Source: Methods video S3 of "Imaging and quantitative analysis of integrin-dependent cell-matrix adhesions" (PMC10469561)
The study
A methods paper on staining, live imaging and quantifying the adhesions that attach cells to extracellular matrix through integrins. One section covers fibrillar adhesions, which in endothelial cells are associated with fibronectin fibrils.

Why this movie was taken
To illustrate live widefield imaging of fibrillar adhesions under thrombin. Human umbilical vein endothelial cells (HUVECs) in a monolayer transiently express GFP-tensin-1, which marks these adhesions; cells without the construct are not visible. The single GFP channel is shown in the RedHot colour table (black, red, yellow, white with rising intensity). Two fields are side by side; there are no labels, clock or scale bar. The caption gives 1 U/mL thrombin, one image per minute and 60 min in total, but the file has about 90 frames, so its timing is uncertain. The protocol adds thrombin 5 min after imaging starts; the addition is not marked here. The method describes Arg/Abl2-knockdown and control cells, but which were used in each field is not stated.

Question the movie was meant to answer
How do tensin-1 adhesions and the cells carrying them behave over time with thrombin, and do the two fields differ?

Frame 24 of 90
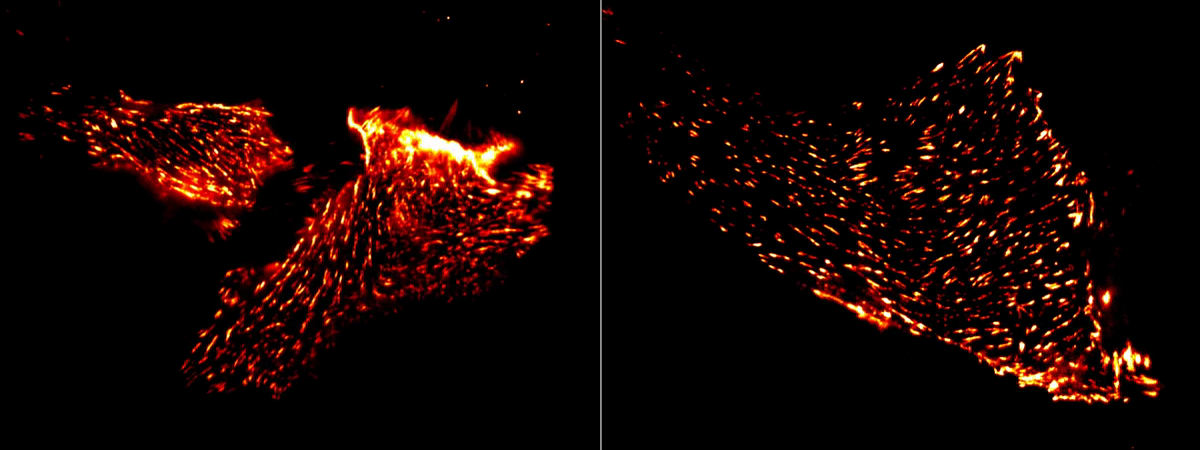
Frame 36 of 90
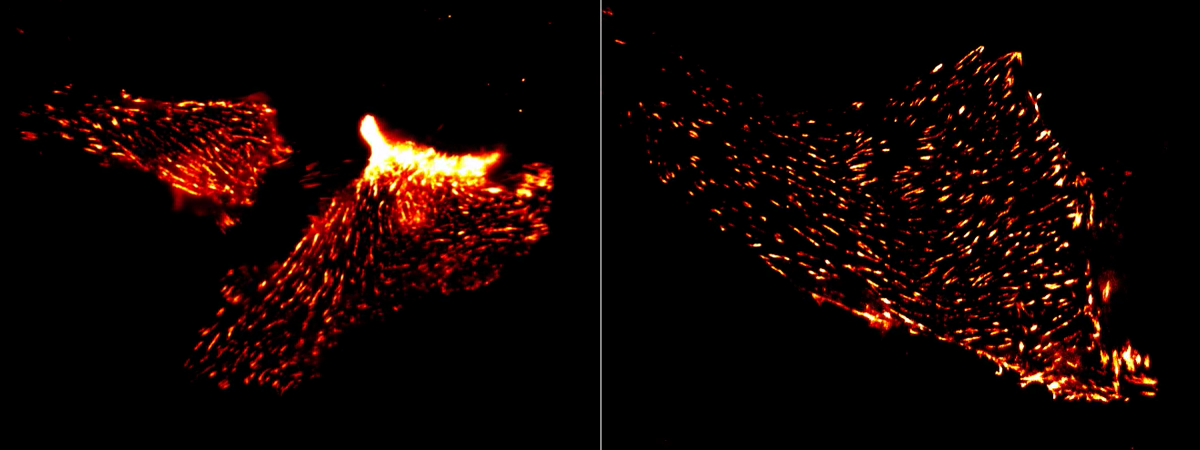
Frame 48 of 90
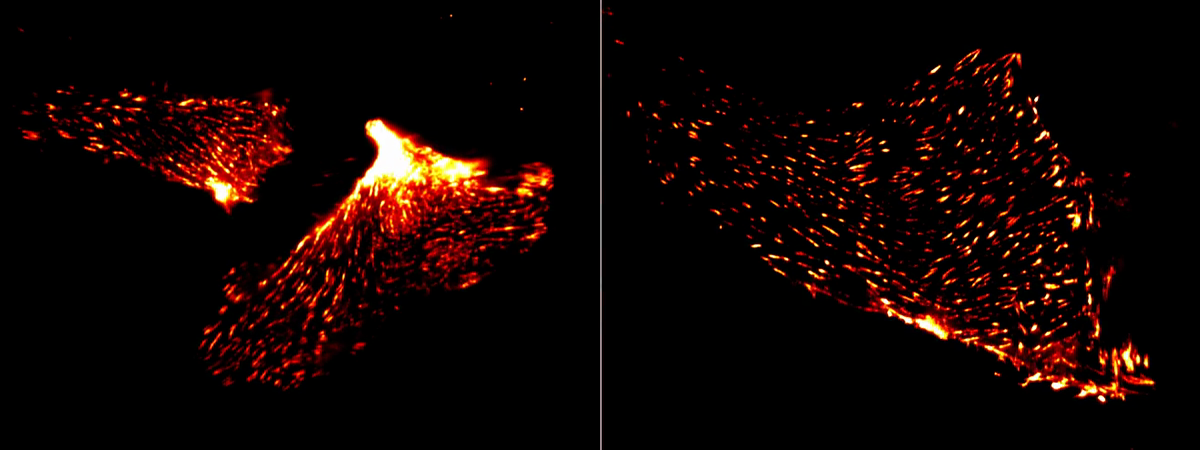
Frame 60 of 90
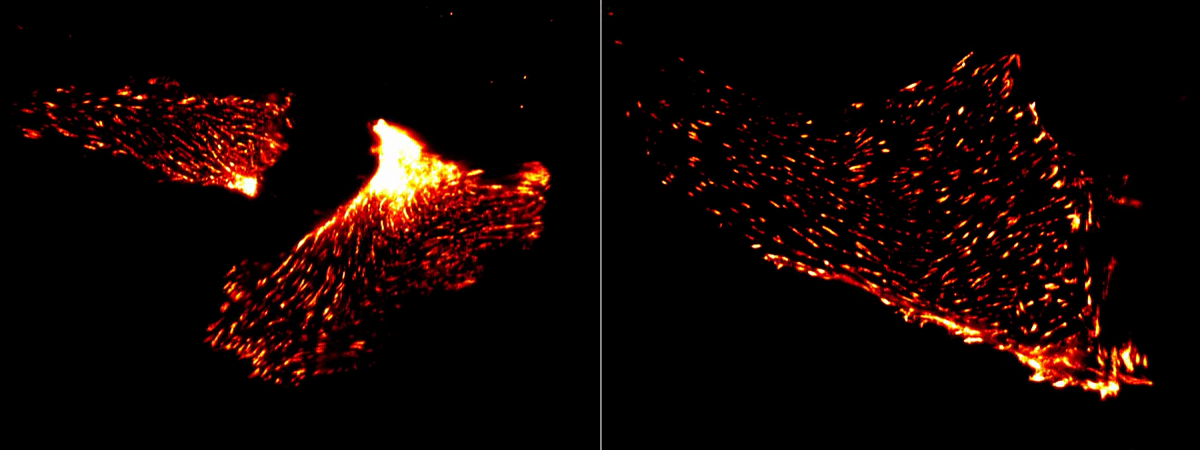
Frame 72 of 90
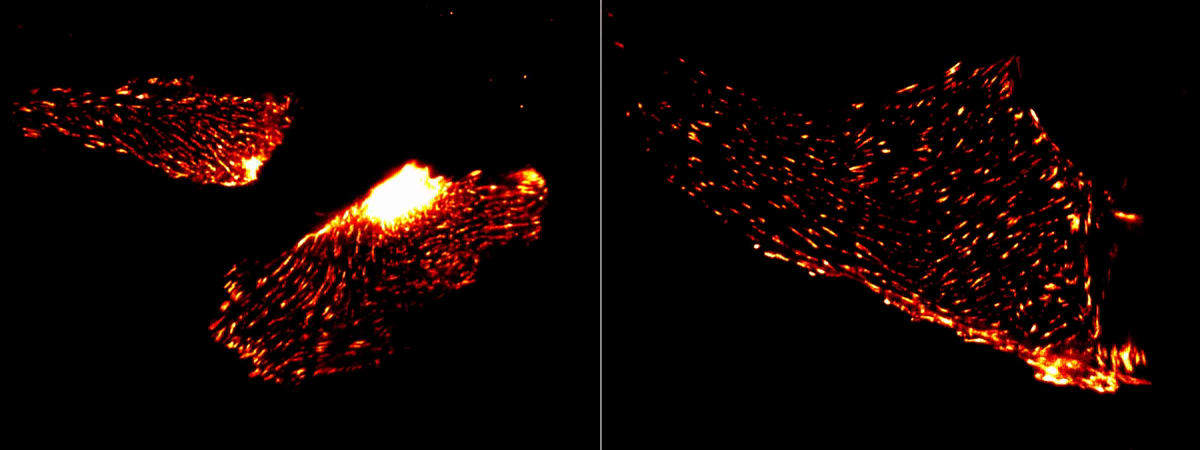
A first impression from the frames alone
The right cell's tensin-1 streak travels along its margin to the corner. Seen: the brightest part of the lower margin lies near mid-margin at frames 24-36, condenses there around frames 44-46, lies nearer the corner at frames 48-59, and merges with a growing corner cluster by frames 64-72. The margin behind it becomes a row of discrete puncta. Notes 5 and 6 described extension in both directions followed by thinning; a moving peak fits better. Interior adhesions beside it hardly move. Inference: folded cortex or cytoplasm is reeled along a peripheral cable toward a strong corner anchor, or a zone of contraction propagates along the edge. This would be a milder form of the moving masses in the left field, so both fields may share one mode of edge behaviour.

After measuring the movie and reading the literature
Bright cell edge slips sideways in two stretches
In one cell that its authors call resistant to thrombin, a bright patch of an adhesion protein really does move along the lower edge, but it stalls before the corner, and the bright corner cluster grows mainly when a second, separate piece of edge slips into it.

The right-hand cell is the one the authors present as resisting thrombin. The first reader saw a bright streak at its lower margin travel to the corner. Two things must be said first. This is one margin of one cell, and the cause cannot be tested: there is no actin, myosin or membrane label, no unstimulated control, and the cell's genotype is not stated.

Something does travel. A kymograph that follows the edge shows a continuous sloping ridge, not spots flickering in place. The peak creeps about 40 pixels in 45 frames, then slips from 146 at frame 45 to 184 at frame 48 and 218 by frame 56, with the largest jump between frames 46 and 47. Just inside the edge the shift is zero in 22 of 22 intervals. Across the interior, 11 tiles move a median of 2.3 pixels over the movie, against 9.0 in 16 left-field tiles. The cell's two other measured margins show no such motion.

It does not reach the corner. The patch breaks into slower lines, leaves puncta behind, and stalls some 60 pixels short. The corner brightens as a second piece of edge moves from 262 to 317. That second slip is less secure: one block-shift test missed it. At the far left, material moves the opposite way.

The best reading is tension with serial release: sections of edge detach, and the slack tensin-rich edge recoils toward anchors that hold. In the main slip the edge begins to pull in two or three frames before the jump, as this predicts. In the other two events the order is unclear. The left-field masses also move along margins, but smoothly, so a shared mode across both fields is not shown. I put the release reading at about even. A reel during the slow creep, a triggering wave of contraction, a fold, or an unseen neighbour remain.

The paper's captions credit sliding and accumulation to the left field and call the right cell resistant, yet Fig. 6B plots the margin movement, with a colour bar that appears reversed relative to both the movie and Fig. 5. The group's earlier study reports sliding and polarized tensin accumulation in thrombin-treated control cells and resistance after Arg depletion. What is left as new is small: stepwise tangential slip along one edge of a cell called resistant. The three other movies use other cells and markers and are not a test. The modest lesson is that "resistant" describes this cell's interior better than its lower edge.

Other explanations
1. Continuous reeling of one packet along a peripheral cable to the corner. For: a thin bright line joins the left attachment to the patch, slow directional creep for 45 frames. Against: stall at s about 236-245, second segment feeds the corner, left end moves oppositely. Reeling of the creep phase alone remains possible. About 0.17.
2. A contraction zone propagating along the edge, triggering each slip in turn. For: the second slip (from about frame 53) follows the first (46-50); flow before edge jump in that slip. Against as a pure wave: puncta themselves shift with the ridge (r 0.72-0.98 at the first slip), so material moves. Only two slips, so order could be chance. About 0.15 as trigger.
3. A lateral ruffle or fold seen in widefield. For: hazy web at frames 40-46, 30 percent rise in summed signal at s 130-250, frames 43-52, more than transport alone gives. Against: resolved puncta persist in the moving patch. About 0.10.
4. Pull or push by invisible untransfected neighbours. Not testable. About 0.07.
5. Drift, focus or display artefact, or independent blinking. Excluded as main cause. Below 0.01.

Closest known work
NEAREST, opened: PMC7996118, same group, HUVEC GFP-tensin-1 with thrombin. Control cells: strong polarized tensin accumulation, sliding, accumulation and disappearance of fibrillar adhesions; Arg-depleted cells keep peripheral adhesions and resist. Same: marker, stimulus, sliding, accumulation. Left as new: tangential slips in steps along one margin of a cell labelled resistant, in one cell.
PMC10469561 opened: Fig. 5A shows adhesions sliding toward the cell centre in contraction.
PMC4750094 opened: thrombin builds peripheral actin bundles with di-phosphorylated myosin in aortic endothelial cells; a plausible edge cable, but no adhesion motion in the passages read.
PMC3718327, PMC7380942, PMC2684528: titles and openings only, not opened; related retraction biology. The searches for tangential or stick-slip edge motion gave no closer match, which in ten title/abstract searches is weak evidence of absence.

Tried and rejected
Independent brightening: rejected by kymograph. Drift: rejected. One packet reaching the corner: rejected by the gap and second track. Left attachment as trigger of the main slip: rejected on timing. A mode shared by both fields: not supported for step size, 0 of 2 left cells as abrupt. Edge retraction leading every slip: shown in 1 of 3 only.
Method failures: a follower for the second segment stuck on a stationary spot, discarded; the first optical-flow run printed nothing, repeated; block shift at s 245-300 (1 px or less) does not show the second slip because stationary spots dominate that window, and flow at s 270-300 reverses to -3.2 at frame 59, so that slip rests on the strip peaks and images; the 7.4 step ratio is inflated by the blob detector switching targets (steps of 13.5 and 10.2 px at later frames). Signal conservation is not claimed: summed signal rose about 30 percent at s 130-250 during the slip.

